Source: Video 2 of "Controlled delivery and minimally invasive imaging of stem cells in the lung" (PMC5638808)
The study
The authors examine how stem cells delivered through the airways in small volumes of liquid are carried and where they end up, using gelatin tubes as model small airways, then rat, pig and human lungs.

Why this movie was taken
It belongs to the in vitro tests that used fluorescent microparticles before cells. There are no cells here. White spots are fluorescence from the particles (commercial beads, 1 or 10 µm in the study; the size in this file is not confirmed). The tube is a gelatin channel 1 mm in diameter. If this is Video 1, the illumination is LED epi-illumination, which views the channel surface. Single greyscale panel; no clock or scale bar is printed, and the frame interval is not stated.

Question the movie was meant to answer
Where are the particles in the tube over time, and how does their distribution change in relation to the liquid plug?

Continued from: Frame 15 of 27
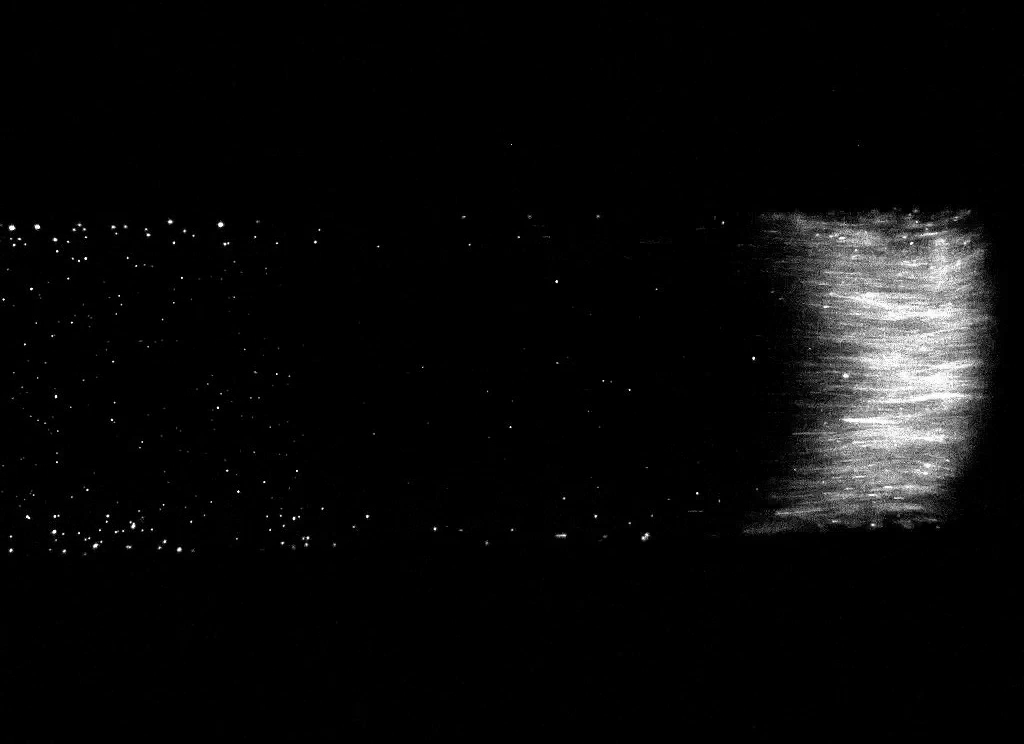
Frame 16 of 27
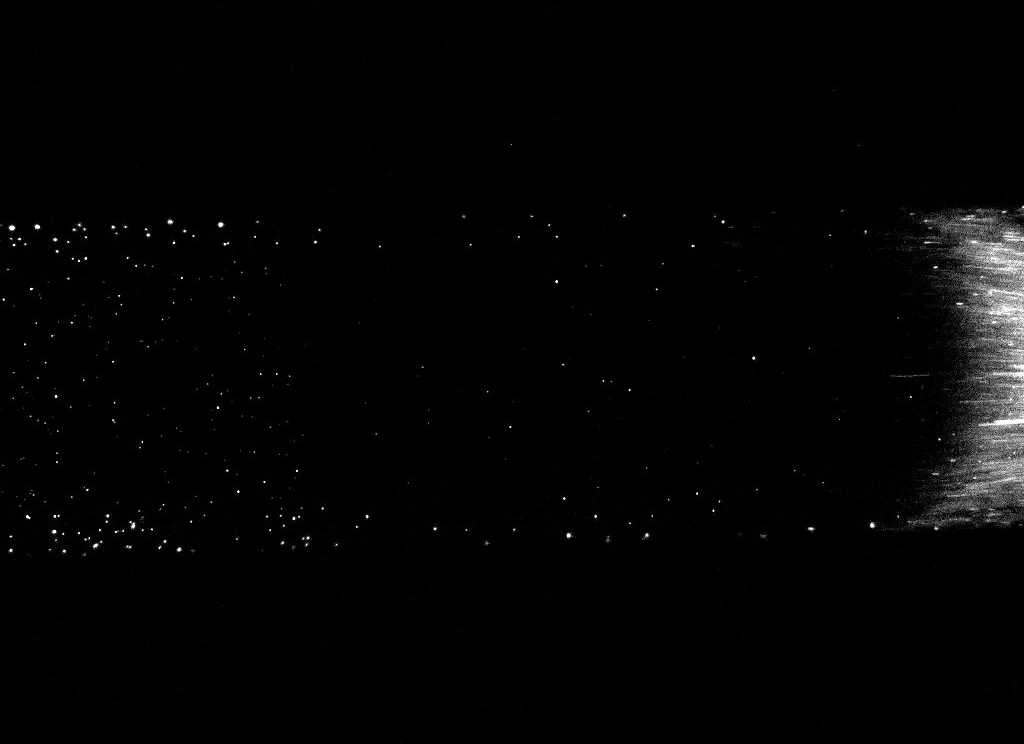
The plug's front has now left the view, so only its rear can be followed. That rear advances another 0.5 tube diameters or so, at least as fast as the recent average, so the air is still driving the liquid deeper into the channel. Plug length and any release ahead can no longer be checked.

At the rear, streaks still converge toward the axis, supporting the circulation described earlier. A lone bead behind the dense suspension leaves a streak about 0.1 diameters long, while a neighbour stays round. Bead-poor liquid therefore probably extends behind the dense core, with slow or attached beads near the wall; the edge of the suspension need not be the air-liquid meniscus.

The newly vacated stretch holds only scattered beads, the brightest along one side wall. Farther back, one streaking wall bead becomes round after drifting about 0.02-0.03 diameters, consistent with film flow dying away. Deposition stays sparse despite the speed.

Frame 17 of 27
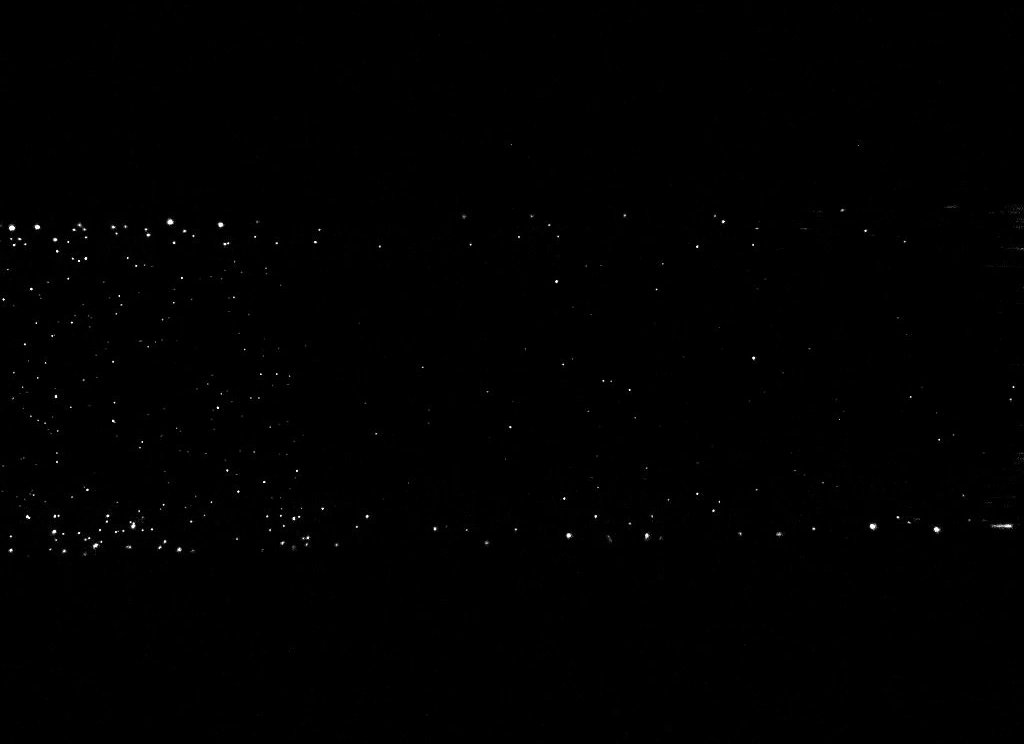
The plug's bead-dense body has now been driven out of view, leaving an air-filled stretch that keeps only a sparse deposit. Its rear has moved on by at least 0.2 tube diameters, so the speed can no longer be measured. The lone streaking bead near the axis has left too, while its round neighbour is in exactly the same place, consistent with one carried by liquid and the other held at the wall.

At the exit end, the last streaks lie mainly beside the side walls, one about 0.06 diameters long, and wall beads behind the vanished core still slide forward by up to about 0.08 diameters. Wall liquid is therefore probably still flowing after the suspension.

The deposit has two levels. It is about four times denser where the plug first stood, drops at the plug's original leading contact line, then stays low and roughly even although the plug's speed more than doubled along that stretch. Faster plugs are expected to leave thicker films (PMC6818804), so speed alone does not explain the pattern; many of these beads probably adhered while the plug rested or crept, or were left when it was first put in. The side-wall concentration may partly come from viewing a curved wall edge-on.

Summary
A liquid plug, held in a 1 mm gelatin channel by surface tension, carried fluorescent beads as stand-ins for cells. With no frame interval given, times are frame numbers. The plug was never fully at rest: its core crept forward from the first frames, by about 0.1, 0.3, 0.6 and 0.9% of the diameter per frame, with its edges pinned, as if pressure were rising steadily. At frame 6 it lurched forward, probably driven by air pressure, and its beads smeared into streaks. The rear contact line slipped at frame 7 and the front at frame 8, after which the plug translated as a unit. It sped up from about 0.1 tube diameters per frame (frame 9) to 0.45-0.5 (frames 13-16). Streaks converged toward the axis at the rear and splayed toward the walls at the front, consistent with the recirculation known in slow gas-liquid slugs (PMC6189802), which keeps beads in the plug. The bead-dense core kept nearly its full length while the front was visible. By frame 17 it had left, leaving sparse beads and probably a thin mobile film: a few wall beads kept sliding forward and had nearly all stopped by about frame 22. After that the deposit did not change through frame 27.

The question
Nearly all beads were in the plug at the start (frames 1-5) and travelled with it (frames 6-16), with none visibly released ahead while the front was in view. The deposit left in view carries about 4% of the initial signal, probably an overestimate because the core was saturated. It is about fourfold denser where the plug first stood, and low and roughly even beyond. Distribution therefore follows the plug, with minor loss to the wall.

A surface view cannot give film thickness or depth, and calibrated speed and final position are missing. The sustained translation contradicts "without flow". The other files appear mislabelled by one place: the one called Video 1 shows the porcine lungs listed as Video 11, and those called Videos 3 and 4 show a tiny, nearly still spot and a larger sinking one, as Videos 2 and 3 should. This movie is therefore very probably Video 1, with 1-µm particles.

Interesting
1. The deposit drops about fourfold at the plug's original leading contact line, then stays level although the speed more than doubled. Contact time may govern retention, so a pause might help cells reach a chosen airway wall. High confidence in the step, low in the cause, because the plug's arrival before the movie could also have left beads there. Test: vary rest time at fixed speed, then count beads and, separately, cells.

2. The front surged along one side wall before evening out (frames 13-15). Uneven wetting could bias which daughter branch receives cells. Confident of the tilt; the consequence is a guess. Test: drive plugs through branching gelatin channels with patterned wettability, with and without surfactant.

3. Some wall beads drifted forward after the dense liquid left, then stopped within a few frames (frames 13-22); one moved 0.07, 0.03, 0.02 and under 0.01 diameters in successive frames. Freshly deposited cells might likewise be moved by later airflow, but only briefly. Good confidence in the drift, from few beads; the film itself is inferred. Test: image a dyed film and track beads or cells under breathing-like airflow after different waiting times.

